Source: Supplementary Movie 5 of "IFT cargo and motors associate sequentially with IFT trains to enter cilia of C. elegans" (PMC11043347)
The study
The authors film single fluorescent proteins in the cilia of PHA/PHB chemosensory neurons in the tail of living, sedated young adult C. elegans, to study how motors and cargo of intraflagellar transport (IFT) get into the cilium. They light only a small window (about 10-15 µm), bleach what is already there, then watch unbleached molecules arrive.

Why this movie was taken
It covers mutants of the transition zone, a dense region near the ciliary base that acts as a diffusion barrier. Left: mksr-1 mutant, in which transition zone organization is disrupted. Right: mksr-1; kap-1 double mutant, which also lacks function of the motor kinesin-II. White signal is OSM-3, the other kinesin-2 motor (labelled eGFP in the frames; the text names OSM-3::mCherry for other strains). Labels mark the dendrites (bottom) and cilia (above); arrowheads mark the ciliary bases. Clock, apparently min:sec, runs 00:00 to 01:38. Scale bar 2 µm.

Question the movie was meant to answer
How do single OSM-3 molecules behave at the ciliary base and in the cilium in each mutant?

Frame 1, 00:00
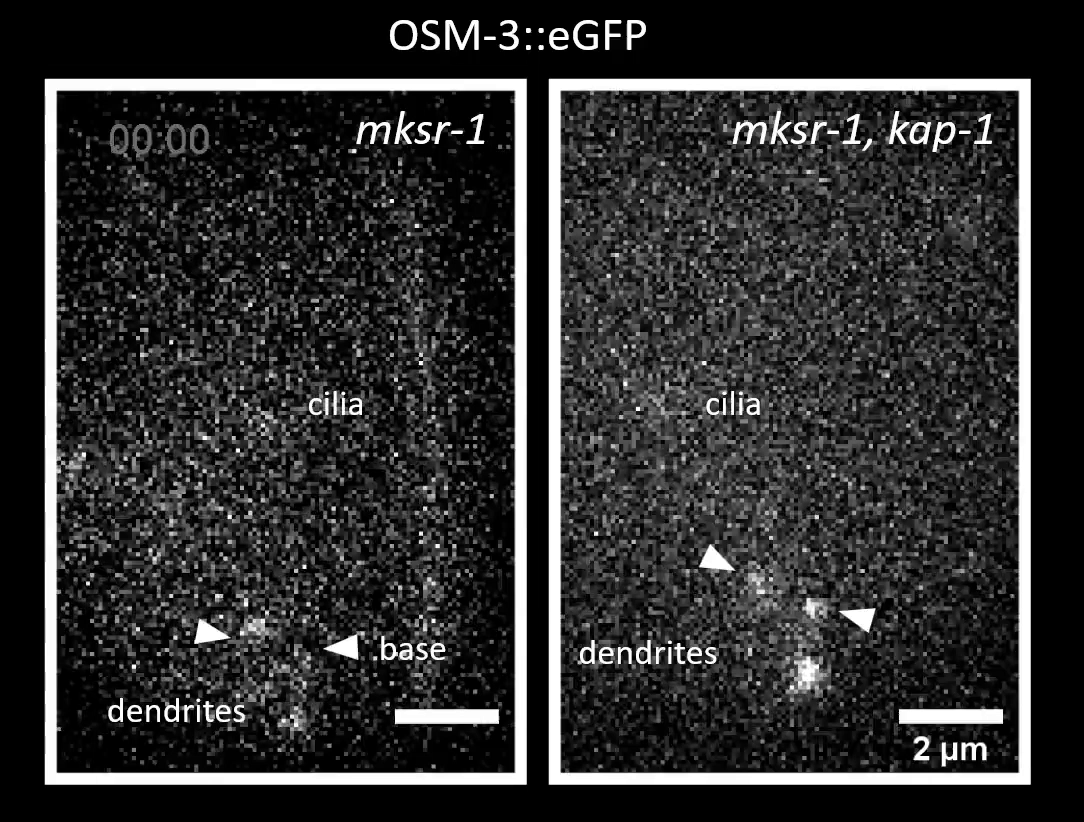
PHA and PHB are sensory neurons whose dendrites each end in a cilium, and here two dendrites carry OSM-3 toward two marked ciliary bases. In wild-type worms, IFT trains assemble at the base. Kinesin-II carries most of the load through the transition zone, then progressively hands over to OSM-3, which drives trains to the distal tip; dynein brings them back. OSM-3 that is not on a train is thought to be autoinhibited and able to diffuse. MKSR-1 belongs to the MKS module of the transition zone, so its loss should loosen the gate. KAP-1 is kinesin-II's accessory subunit, so in the double mutant OSM-3 should have to power anterograde transport alone. The comparison asks whether OSM-3 docks, pauses or passes straight through a disrupted base, with and without its partner.

At this moment both ciliary shafts hold almost no detectable OSM-3, consistent with the earlier pool having been bleached. In mksr-1, weak OSM-3 signal sits at one base and in the dendrite below the other. In the double mutant, OSM-3 is at both bases, with a brighter cluster about 1 µm down one dendrite, perhaps several molecules waiting or arriving. One frame cannot separate bound from diffusing motors, and brightness cannot be compared between strains if display scaling differs.

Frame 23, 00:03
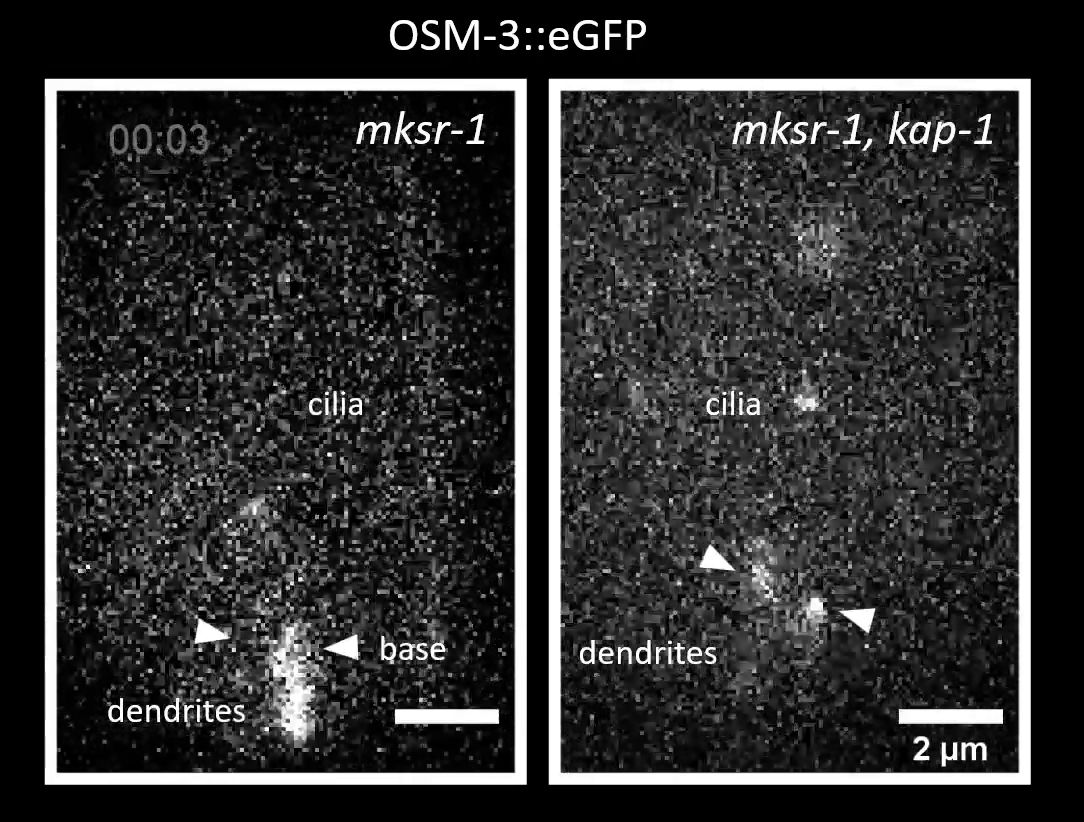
In the double mutant, OSM-3 enters one cilium and runs along it without kinesin-II, after a slow start at the base. One motor creeps from about 0.35 to 0.95 µm past the base by 00:02, at roughly 0.4 µm/s, then breaks away and reaches about 4 µm by the end, mostly at 1.5-2 µm/s. This fits a motor first held or hindered at the transition zone, then released into OSM-3-driven transport; one advance of about 1 µm within 0.3 s leaves the link slightly uncertain. Ahead, a fuzzier spot moves tipward at a similar speed to more than 6 µm, but it appeared abruptly, so its origin is unknown. At the other base, OSM-3 settles within about 0.1 µm from 00:02, probably docked.

In mksr-1, a faint spot leaves one base without pausing and advances about 2 µm at 0.7 µm/s, slower than in the double mutant, as expected if kinesin-II restrains shared trains. Another faint spot advances from about 5 to 7 µm. OSM-3 also fills the last 2 µm of the other dendrite, probably as mobile motors, though so brief a signal does not test the gate.

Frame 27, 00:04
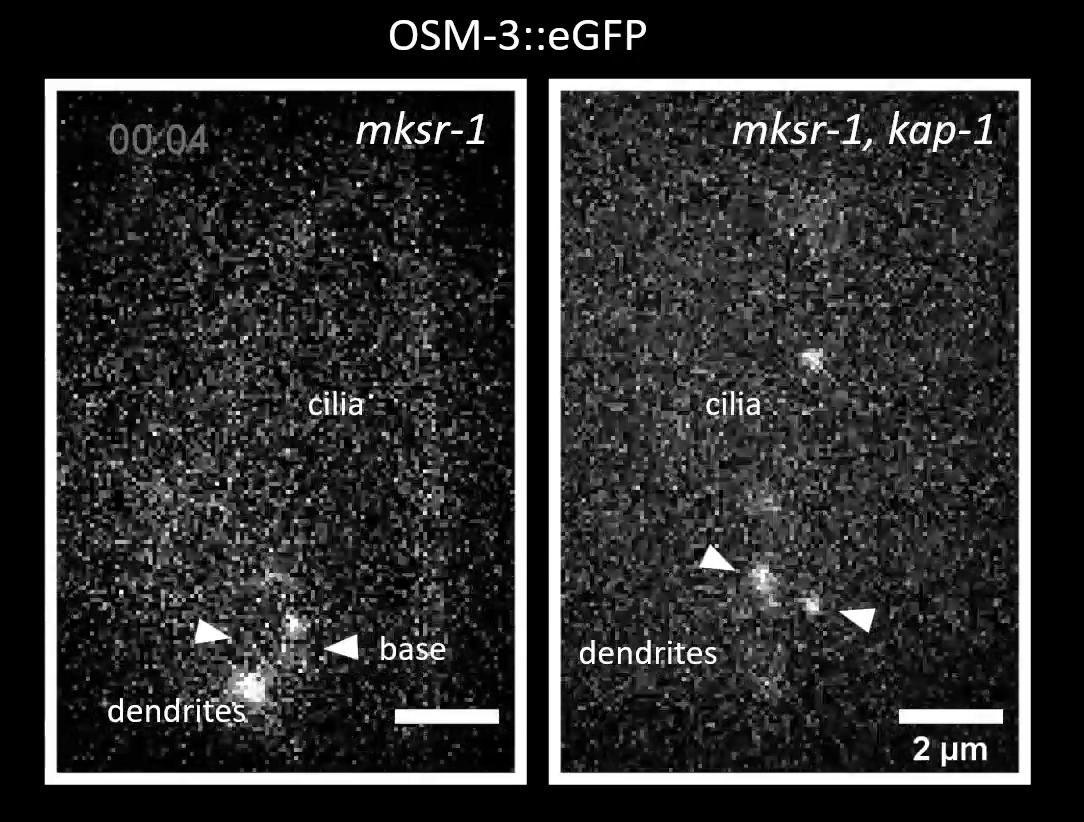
OSM-3 below the mksr-1 base is mobile: within two recorded frames, the 2 µm dendritic streak broke up, leaving a small spot near one base and a compact cluster about 1 µm below the other. The streak was probably one or a few diffusing motors blurred during the exposure. Motors cannot cross between neurons, so the lateral cluster is either in the second dendrite or at the edge of one wide ending. In this strain's cilium, the leading spot advanced about 0.4 µm, then was lost by bleaching, defocus or detachment, while a fainter motor behind it reached about 1.2 µm past the base.

In the double mutant, the same motor spot advances about 0.8 µm tipward, in uneven steps, supporting directed OSM-3 transport without kinesin-II. The distal spot fades. OSM-3 persists at both bases, most steadily at one, consistent with docking, while a faint new signal appears about 1.4 µm past that base, perhaps another entrant.

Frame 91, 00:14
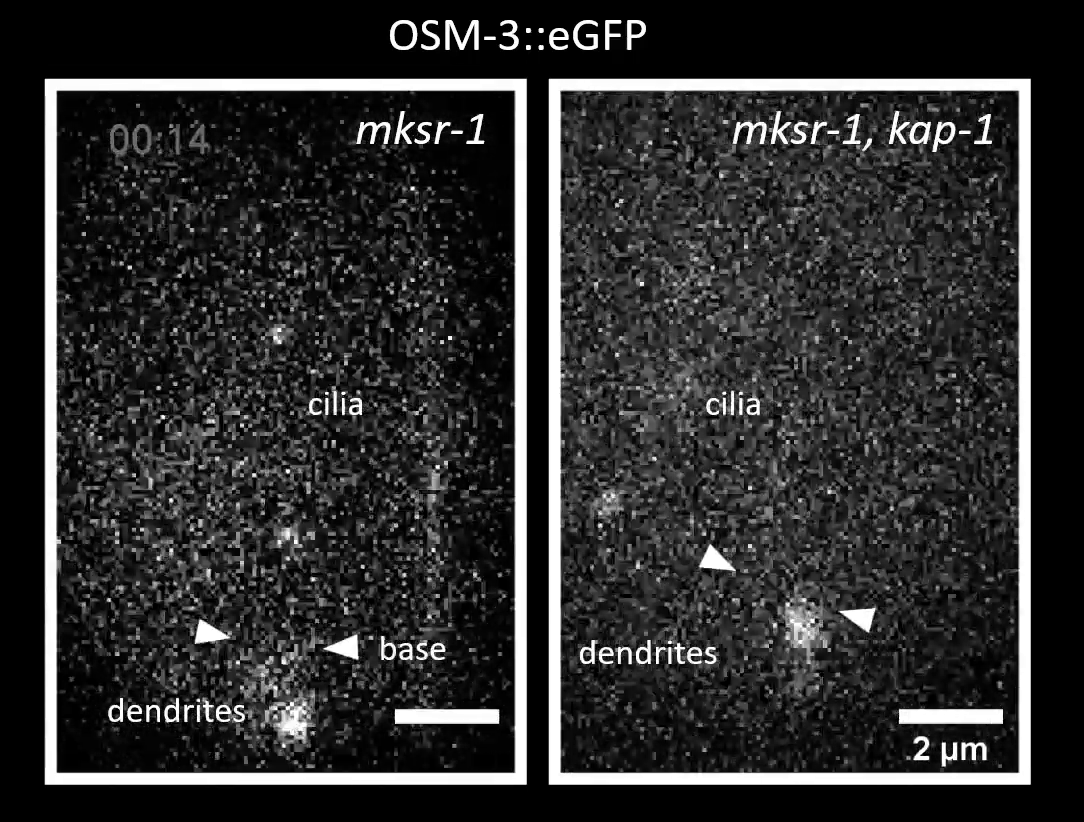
OSM-3 now shows two ways into the cilium. In mksr-1, motors glide in slowly and almost without pausing. Two entrants leave one base between 00:03 and 00:08 at about 0.5 µm/s and reach 1.3-1.6 µm. A third starts about 0.3 µm past that base at 00:11 and reaches 2 µm by 00:14, its speed rising from about 0.5 to 0.6 µm/s. These values match known kinesin-II speeds in vivo, near 0.5 µm/s [PMC7018031], as though OSM-3 rides kinesin-II-driven trains. Farther out, a spot advances from about 5.5 to 7.9 µm between 00:08 and 00:10, near 1 µm/s, fitting transport by OSM-3. Below the bases, signal shifts and reforms, so fresh motors probably keep arriving.

In the double mutant, the motor already in the cilium runs to about 7 µm by 00:06. OSM-3 at the other base then ends several seconds of docking: from 00:09 a faint spot moves from about 0.3 to 2.1 µm by 00:10 and about 6 µm by 00:13, near 1.3 µm/s. At least part of the docked signal therefore probably left by entering the cilium. New OSM-3 gathers below and around the bases, ending as a broad cluster at one.

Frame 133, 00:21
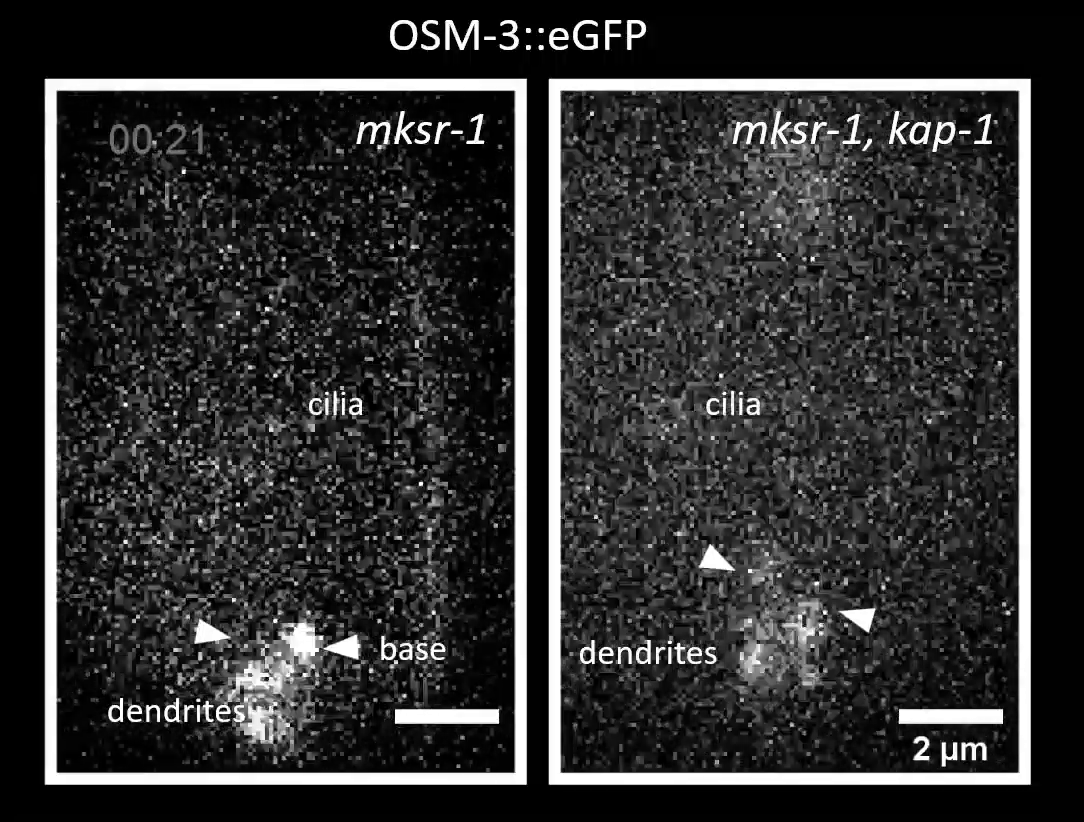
OSM-3 keeps entering the mksr-1 cilia, then reaches the bases in a large burst. The slow entrant gets to about 2.4 µm by 00:15, and a faint distal motor continues to about 7.4 µm by 00:16. A new motor appears about 0.7 µm past the other base at 00:16 and reaches 2.2 µm by 00:17, near 0.8 µm/s. Dendritic signal keeps reforming below the bases. From 00:19 a patch brightens within about 0.5 µm of one base, with two further clusters 1-2 µm down the dendrite by 00:21. One fluorophore should not brighten this way, so more motors probably arrived, unless they moved into focus.

In the double mutant, OSM-3 holds about 0.35 µm past one base from 00:16 to 00:17, is gone for over a second, and returns nearer the base by 00:19. This supports brief, repeated docking without kinesin-II rather than one long hold. At the other base, signal sits slightly below the arrowhead from about 00:15 to 00:18, while dendritic signal shifts. The late haze about 8 µm up the cilium is too diffuse to call transport.

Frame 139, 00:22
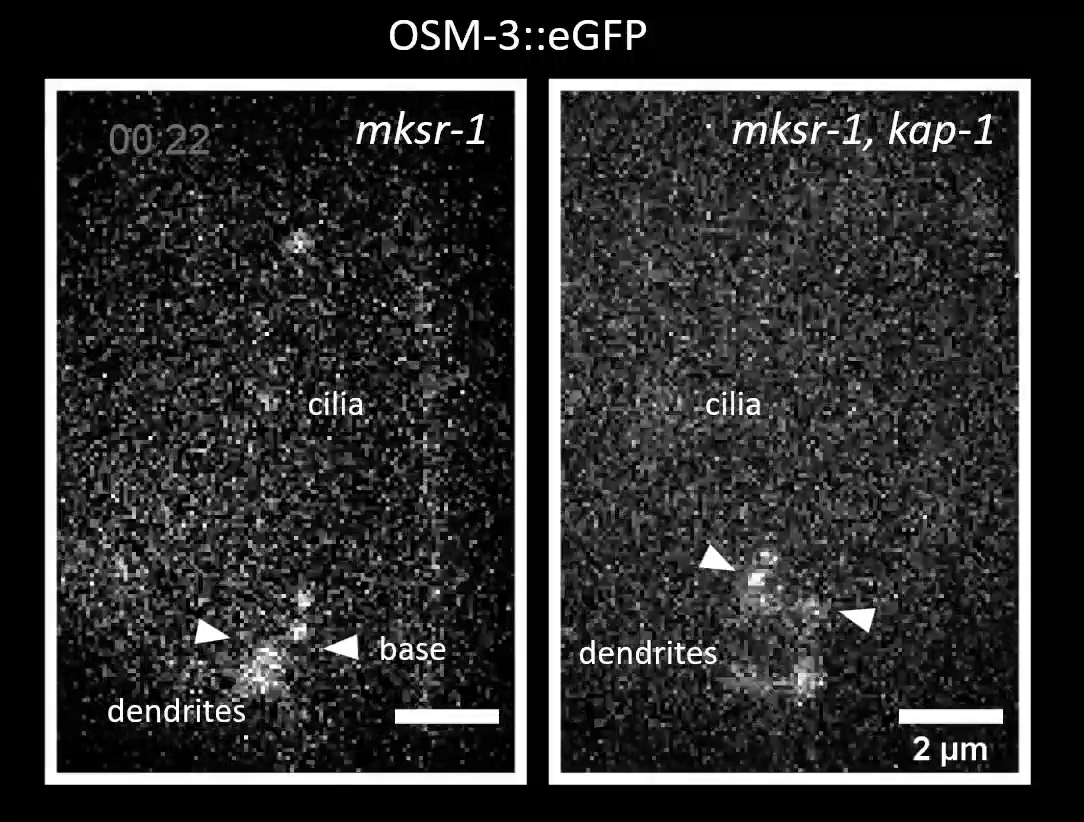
OSM-3 turns over quickly at the mksr-1 base instead of building a lasting pool. The bright base spot dims sharply within one exposure, and the dendritic clusters shift and shrink, as expected of unbound motors. A small spot then emerges about 0.6 µm past this base and sits about 0.8 µm past it at 00:22, with another just behind. Motors are probably stepping into the transition zone, but the advance is too brief to give a speed or name the driving motor. Another spot suddenly appears about 7.5 µm up the cilium, too far to have walked from the base in that time; it may have diffused there, then bound, or come into focus.

In the double mutant, OSM-3 brightens at one base, then the other. These are different neurons, so this is not one motor crossing. The second base ends with two spots about 0.4 µm apart, consistent with one docked motor and another in early entry. The distal haze vanishes without a visible run.

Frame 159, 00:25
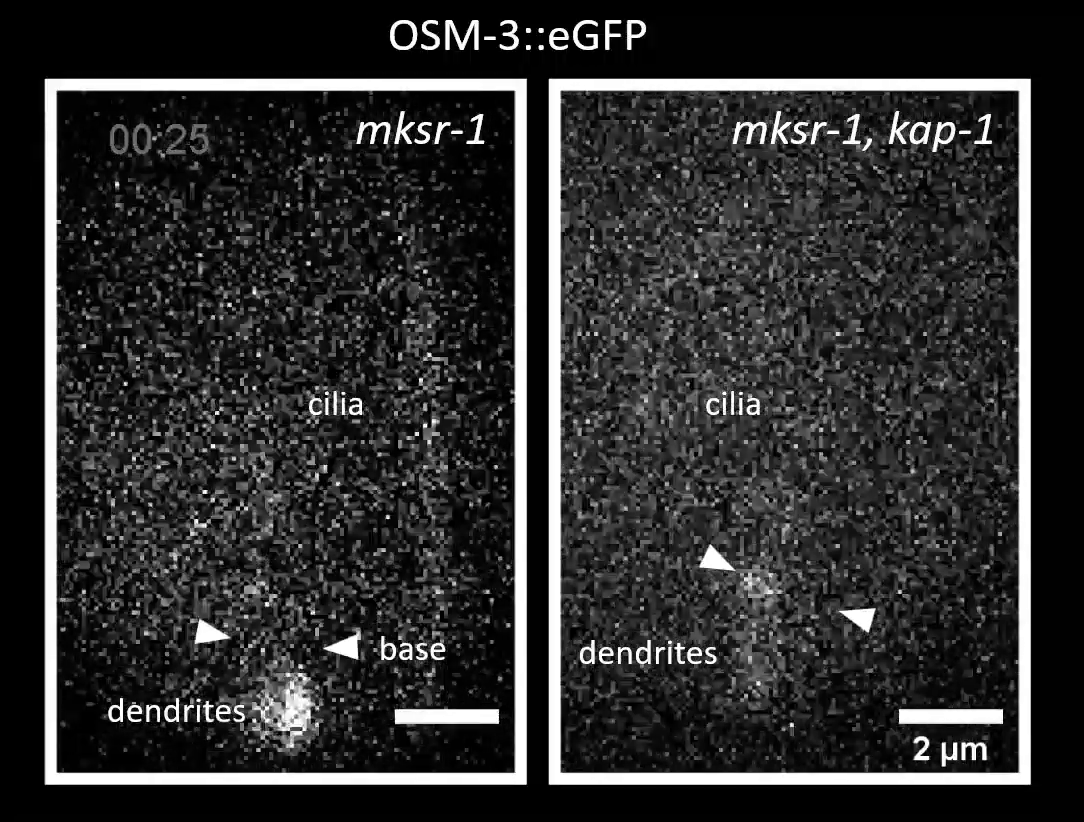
OSM-3 reaches the disrupted base in bursts, and only a small part of each burst appears to enter the cilium. In mksr-1, the spot just past one base advances to about 2.3 µm by 00:24, at roughly 0.7 µm/s, before it is lost. That steady, slow movement fits a kinesin-II-driven train. Behind it, a bright patch of OSM-3 spans both bases at 00:23, then breaks up within a second, ending as a cluster over 1 µm down the dendrite. Most of these motors were therefore probably diffusing rather than docked. Past the other base a faint spot creeps on to about 1 µm by 00:25. The distal spot shifts about 0.75 µm toward the base, then disappears; dynein-driven return or diffusion would fit.

In the double mutant, OSM-3 creeps from about 0.4 to 0.8 µm past one base by 00:24, at only 0.1-0.2 µm/s, as if held in the transition zone. In the other cilium, a motor advances from about 0.5 to 2.2 µm between 00:23 and 00:25. At near 1.4 µm/s, this entrant is already faster than those in mksr-1, as expected if OSM-3 works alone.

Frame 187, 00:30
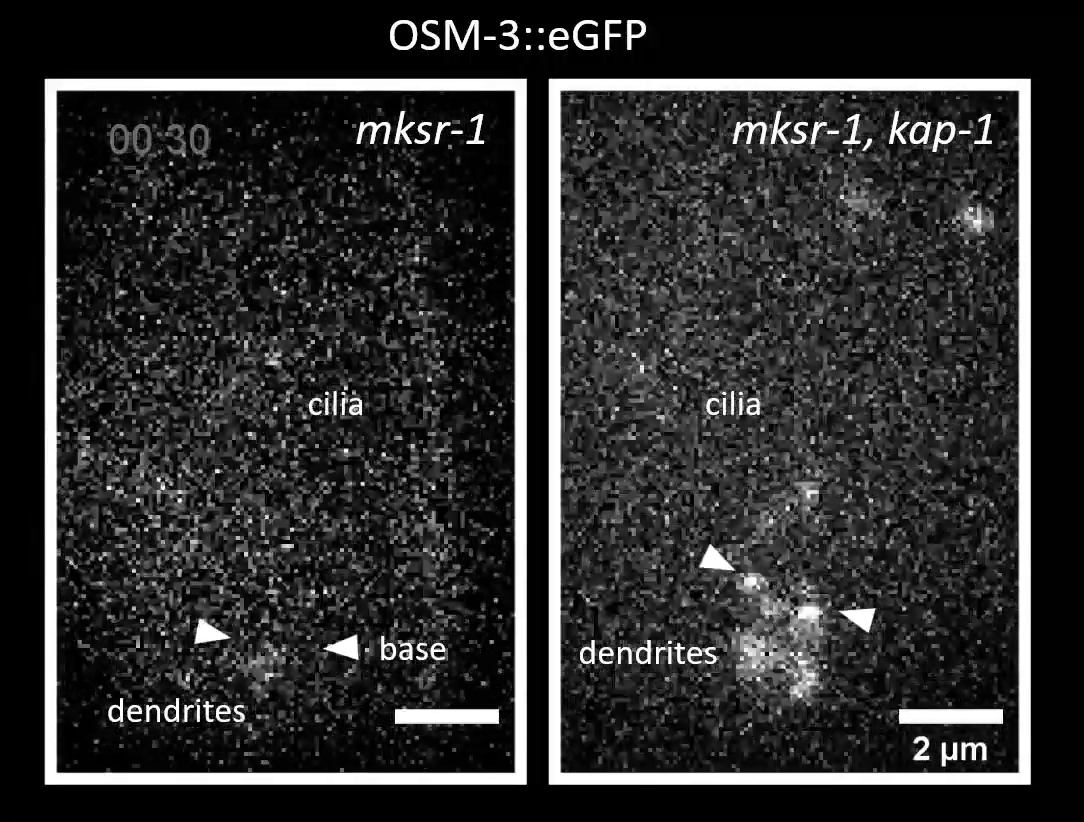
OSM-3 now shows its clearest docking so far without kinesin-II. In the double mutant, signal condenses into a compact spot at one base by 00:26 and stays within about 0.1 µm through 00:30. Its brightness rises and falls, so motors may be joining, leaving or bleaching at a fixed site, while dendritic OSM-3 below keeps reshaping. The creeping motor of the previous seconds appears to have been released: a faint spot goes from about 2 to 4.8 µm between 00:26 and 00:28, near 1.4 µm/s. By 00:30 the other base also holds a compact spot, and another lies about 2 µm past it, perhaps an entrant. A bright source level with the tips lies about 3 µm to the side of the cilia, so it is not ciliary OSM-3. A dimmer one nearer the tip shows no run bringing it there.

In mksr-1, the dendritic cluster reaches the base by 00:26 but disperses within a second, so it was mostly mobile. A faint motor, first clear near 3.4 µm at 00:27, moves steadily to about 5.5 µm at 0.8 µm/s. Another farther out advances about 1 µm near 1.4 µm/s, then is lost.

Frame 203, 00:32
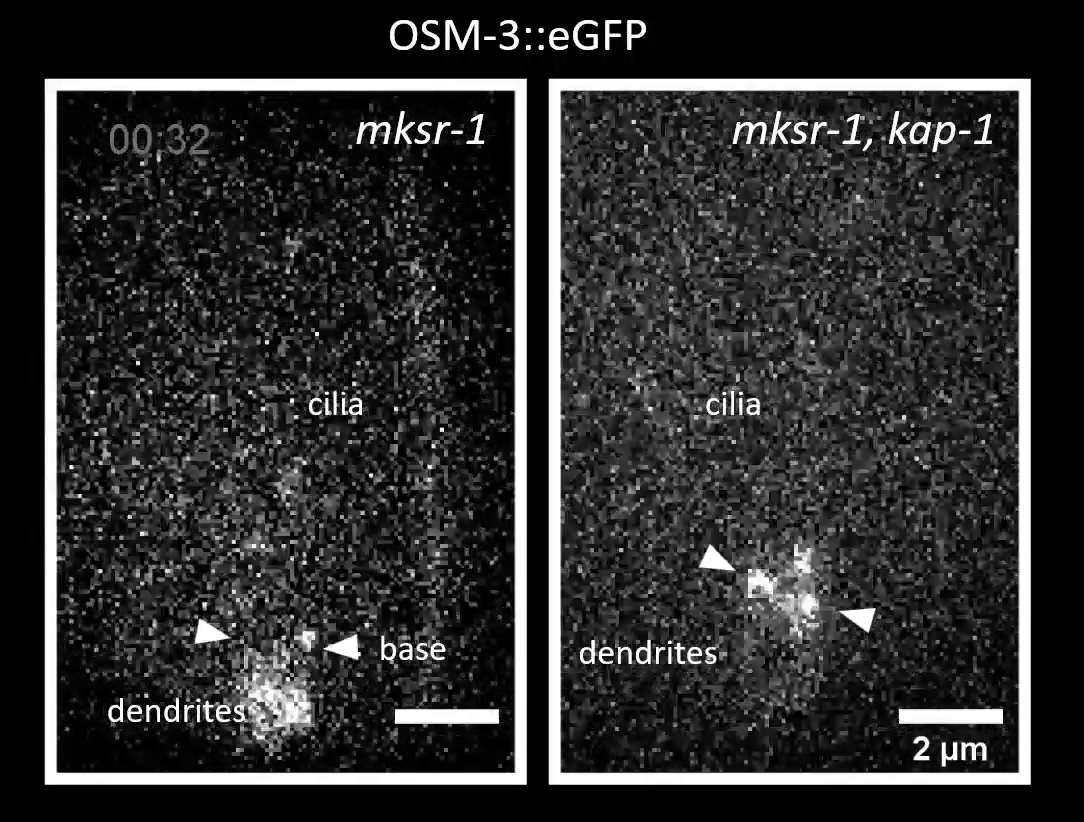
OSM-3 in the mksr-1 cilium extends a long, continuous run, showing that motors past the disrupted gate can still transport processively. The faint spot advances steadily from about 5.5 to 7.7 µm beyond the base in roughly 2.5 s. At about 0.9 µm/s it moves at nearly the same pace as before, so this outer stretch shows sustained transport, probably powered by OSM-3, rather than a visible handover. Nearer the base, another faint motor moves from about 1.2 to 1.8 µm. Below, a fresh burst of OSM-3 reaches the dendrite end by 00:31. A spot touches one base, is gone within two or three exposures, then reappears there, so these visits are brief.

In the double mutant, OSM-3 stays within about 0.2 µm of the same base and reaches its brightest level, so motors have probably accumulated on a site that does not move. The other base loses and regains signal. The earlier entrant may move another 1.3 µm tipward near 2 µm/s before it is lost.

